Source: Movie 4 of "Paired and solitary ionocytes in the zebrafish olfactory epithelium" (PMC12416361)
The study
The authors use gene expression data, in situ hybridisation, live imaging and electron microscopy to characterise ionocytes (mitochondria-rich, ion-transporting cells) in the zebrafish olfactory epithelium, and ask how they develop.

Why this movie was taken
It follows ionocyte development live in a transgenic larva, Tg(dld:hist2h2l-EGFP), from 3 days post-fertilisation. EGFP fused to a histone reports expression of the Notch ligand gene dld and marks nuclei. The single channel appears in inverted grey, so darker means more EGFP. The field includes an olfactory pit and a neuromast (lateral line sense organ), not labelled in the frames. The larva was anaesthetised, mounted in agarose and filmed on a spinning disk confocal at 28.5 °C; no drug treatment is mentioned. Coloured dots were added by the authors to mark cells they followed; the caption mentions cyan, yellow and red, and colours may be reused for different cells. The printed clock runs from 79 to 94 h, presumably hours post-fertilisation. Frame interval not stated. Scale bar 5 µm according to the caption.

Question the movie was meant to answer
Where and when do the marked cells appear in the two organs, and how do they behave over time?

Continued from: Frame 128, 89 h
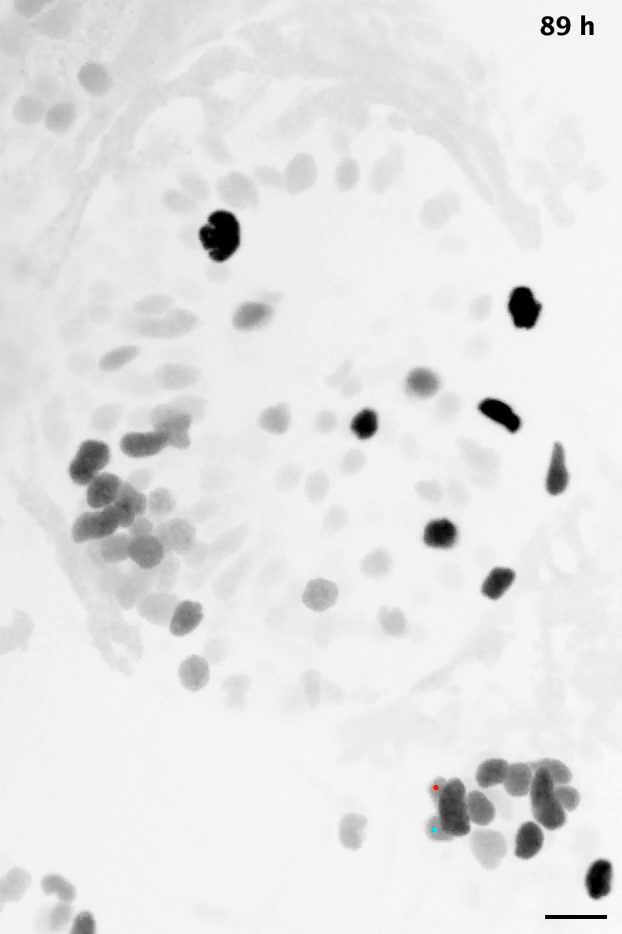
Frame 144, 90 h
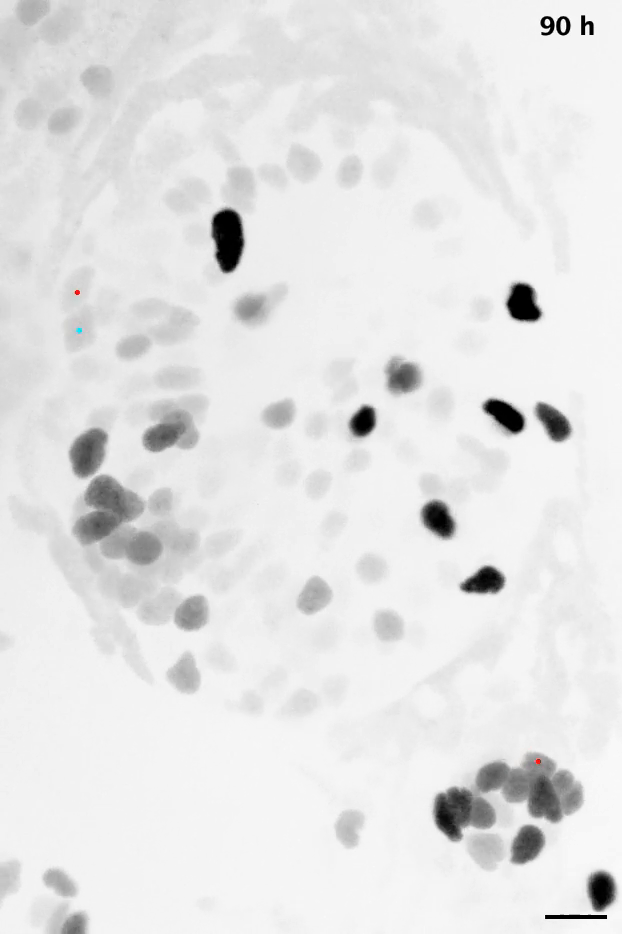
A cell at the neuromast's pit-facing edge divides. It is the edge cell that was barely labelled at 79 h and whose dld reporter rose strongly before 85 h. Its block-like nucleus swells into a sphere, its chromatin condenses into coarse, dense clumps, and about 20 minutes later two separate dense masses stand apart, as in anaphase. They then lie against each other, not yet rounded, at 90 h. Separation into two masses shows mitosis rather than death. In other neuromasts dld is expressed in proliferating hair-cell progenitors (PMC6363392), which divide symmetrically into two hair cells (PMC6433462), so this may be one.

Around it the dotted pair separates. The red-marked cell drops from view, then reappears along the organ's pit-facing side, moving further among its nuclei. If it is the same cell, it has now probably entered. The cyan-marked cell stays by the dividing one until its marker disappears, so its fate is unclear.

At the pit's margin, outside the crowded nuclei, two faint adjacent nuclei are newly marked, after showing as barely visible outlines from 89 h. They may be ionocyte precursors just starting dld expression, or cells moving into view.

The earlier margin pair drifts further apart: the tapered cell moves away from the neuromast, then stalls beside an intense neighbour, weakening the case for lasting partnership.

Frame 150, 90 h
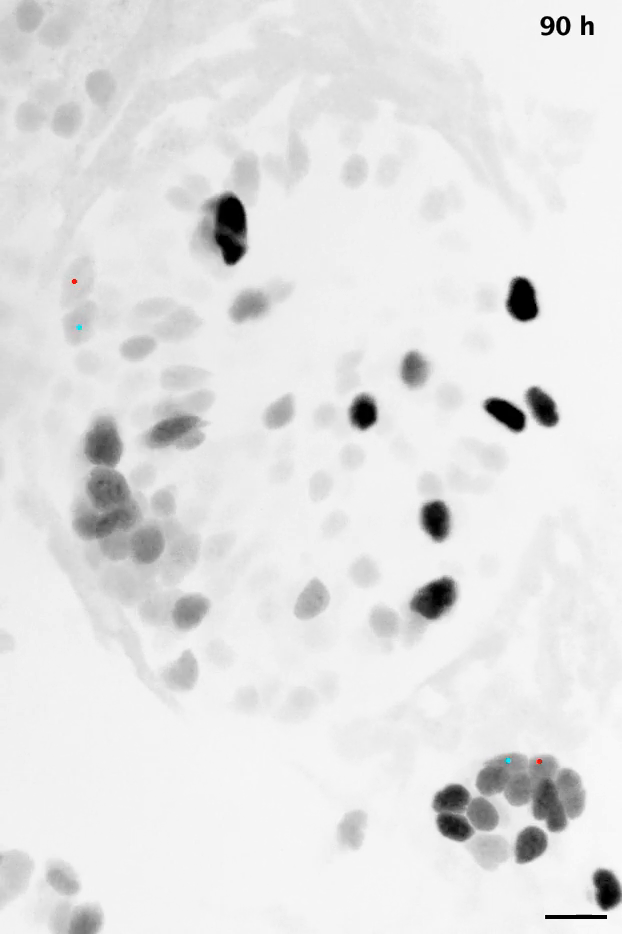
The division at the neuromast's pit-facing edge is completed: the adjoining chromatin masses round up, mostly late in the interval, into two compact, equally dark nuclei lying side by side, about 45 minutes after they separated. Two matched daughters suit the symmetric hair-cell progenitor divisions known from other neuromasts, although hair-cell identity is not shown here.

The cyan-marked cell's marker returns almost at once beside the red-marked cell, so its loss was brief. Both pale nuclei now sit along one edge of the cluster, flush with its cells, without exchanging places. The pair has probably joined the organ, and entry seems not to have required either to divide.

In the pit, the intense cell nearest the neuromast squeezes along the lining and slightly inward. It is the same member of the unmarked margin pair that moved inward and back at 87–89 h, and its total dld reporter has more than doubled since 86 h. Its nucleus pinches into a dumbbell, then broadens beyond the constriction while slowing, as a soft nucleus clearing a tight gap would.

The faint margin pair stays adjacent, in order and weakly labelled, so any rise in dld expression is slow.

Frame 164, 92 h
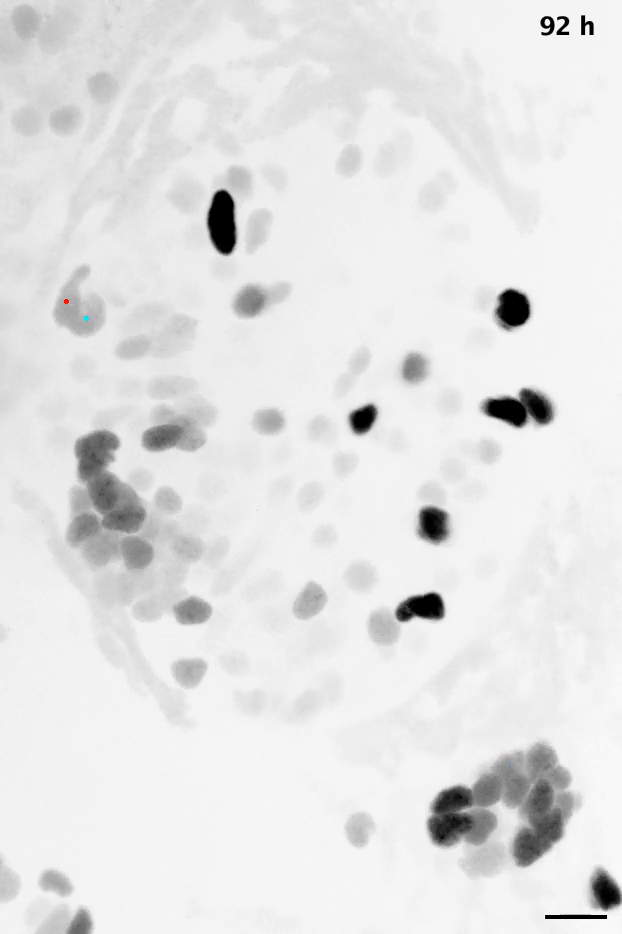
The faint pair at the pit's margin now begins to turn around each other, as the neuromast pair did before it entered. The two nuclei stay stacked in the same order for most of the interval, drawing slightly closer. In a quick late step the red-marked one then bends around the outer side of its partner, leaving a thin tail behind. The cells are probably pivoting in contact, though a full exchange is not yet seen. Meanwhile dld reporter rises in both: the red-marked nucleus about doubles and the cyan-marked one gains nearly half, leaving them equal. Expression has probably switched on in both partners, and rearrangement starts before any visible inequality. In neuromast precursors, too, both daughters express dld at first (PMC11528218). This strengthens the case for olfactory ionocyte precursors, with identity still unproven.

In the neuromast, the red-marked nucleus bulges from the edge while staying beside its partner, so integration is probably still being adjusted. The organ's late change in outline may partly reflect a twitch. The two daughters remain adjacent and equally dark.

The intense pit cell nearest the neuromast narrows again, its nucleus pushing a small lobe inward past a constriction, so it is still squeezing between neighbours.

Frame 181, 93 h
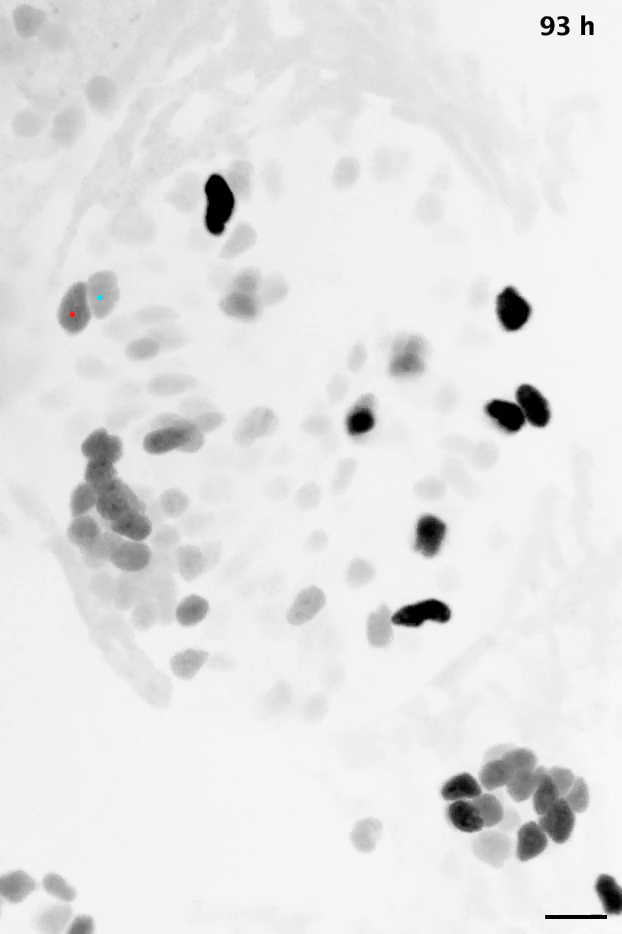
The pair at the pit's margin completes its exchange of places, and its two cells become visibly unequal for the first time. The red-marked cell slides early and quickly along the outer side of its partner. Its nucleus draws in the tail, passes through a side-by-side stage and ends compact on the far side, while the cyan-marked cell shifts inward.

The difference opens during the side-by-side stage, not after it: the red-marked nucleus starts to darken there and ends about 1.7 times as dark as its partner, which stays constant. Compaction may contribute, but the difference keeps growing, so dld expression has probably risen in one cell. That would suit Notch sorting two fates, with the ligand-richer cell signalling to its partner; in neuromasts the dld-high partner becomes the foxi3a-positive ionocyte (PMC11528218). Histone-EGFP lags behind expression, so the true divergence may be earlier.

Beside the pit's crowded margin, a small nucleus breaks into a ring-like piece and unequal round bodies, which part and fade within about half an hour. This looks like cell death rather than mitosis, since no matched daughters form.

The intense cell nearest the neuromast loses its constriction and becomes a smooth rod. The neuromast's two daughters stay adjacent and equally dark.

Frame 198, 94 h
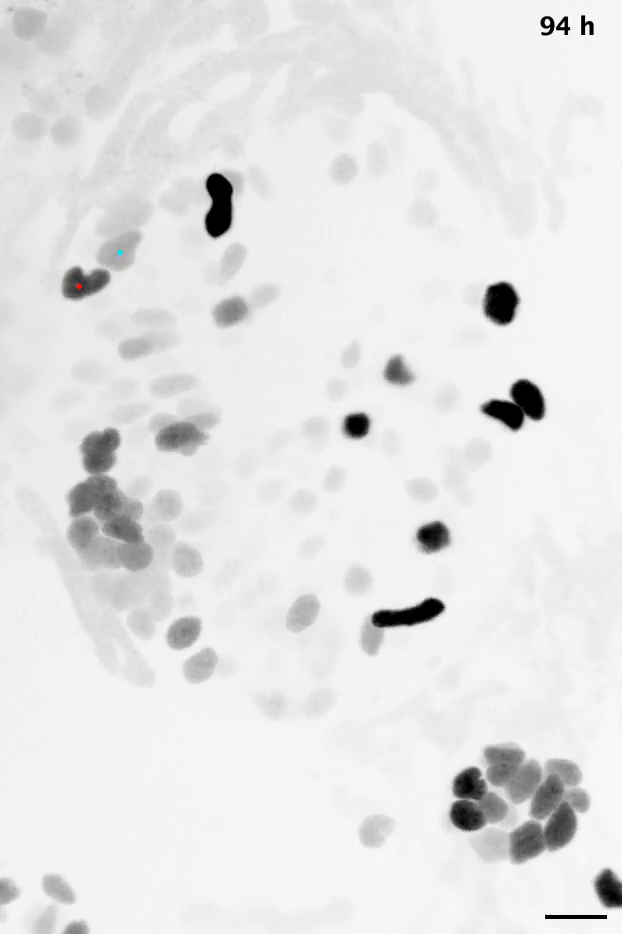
The pair at the pit's margin grows more unequal: the red-marked cell keeps darkening, gradually, to about two and a half times its cyan-marked partner, which stays pale and constant. Late on, the red-marked nucleus deforms into two joined lobes, one reaching inward beneath its partner, yet remains dark. This weakens the compaction explanation and supports rising dld expression in one cell, as Notch sorting of two fates would predict, though Notch activity itself is not reported here. The lobes are probably a nucleus squeezing through a gap, since no mitotic condensation precedes them. Both cells also travel along the margin away from the neuromast, the cyan-marked one leading and stretching, without another exchange.

The intense cell nearest the neuromast is still meeting obstacles: its nucleus pinches again briefly, then straightens into a long rod reaching inward across a pale neighbour.

The neuromast's two daughters stay adjacent and similarly dark, with no sign of diverging fates.

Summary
The larval nose and neuromast are working sense organs that still gain, lose and rearrange cells. dld, which encodes a Notch ligand, is switched on in selected cells of both during the movie.

From 79 to about 86 h, a weakly labelled pair beside the neuromast turned around each other, back and forth, and approached. It reached the organ's wall at 86 h and had probably joined by 90 h, without dividing. At 79–81 h the neuromast lost at least three nuclei, probably four, which condensed, broke up or were carried out. An edge cell, barely labelled at 79 h, darkened about tenfold by 85 h and divided at about 90 h into two equally dark daughters, which stayed adjacent to 94 h.

In the pit, a nucleus at the margin farthest from the neuromast went from weak at 79 h to among the darkest by 88 h and then crawled along the lining. An unmarked pair emerged at the outer margin at about 82 h, travelled toward the neuromast, exchanged places at 85 h and separated by 87 h. A second, marked pair, faintly visible from 89 h at another margin, exchanged places at 92–93 h and became unequal in reporter from 92 h. The long-established intense cells largely held position.

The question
The movie answers partly. Marked cells appear as adjacent pairs at organ edges: beside the neuromast from 79 h, and at the pit's margin by 90 h, away from the neuromast. Both pairs turn around each other and exchange places. The neuromast pair moves up to the organ (79, 82 and 86 h) and probably into it (90 h); its small early reporter difference does not last. The pit pair rises together from faint (90 to 92 h), then one cell darkens to about two and a half times its pale partner (94 h).

This supports similar behaviour in both organs. Ionocyte identity, the pairs' origin, Notch activity and final fate are not shown, and the pit pair's integration is unfinished when the movie ends.

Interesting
1. Both cells of the unmarked pit pair become strongly labelled: faint at 82 h, moderate at 86 h, intense at 94 h, when they lie far apart. Unlike the marked pair, they may share a fate, or each may acquire a new partner. The inward-moving cell was followed without gaps from 86 h, so this is fairly sure. Test with photoconversion, a live Notch reporter and ionocyte markers.

2. In the marked pit pair, both cells gain reporter equally until the exchange of places begins; inequality opens while they lie side by side. Contact or position might help set Notch asymmetry, but histone-EGFP lags, so an earlier difference could be hidden. In neuromast pairs, reporter becomes unequal after the precursor divides (PMC11528218). The order of events is fairly sure, the cause a guess. Test with a short-lived dld reporter and timed Notch inhibition, asking whether exchange persists.

3. The neuromast lost several cells at 79–81 h, and meanwhile an edge cell began to gain dld reporter and later divided, as hair-cell progenitors do in other neuromasts. This could be replacement, ordinary turnover or a response to imaging damage. Division is certain, the reporter rise well supported, deaths likely, any link unknown. Test with death, macrophage and hair-cell reporters under lower light.

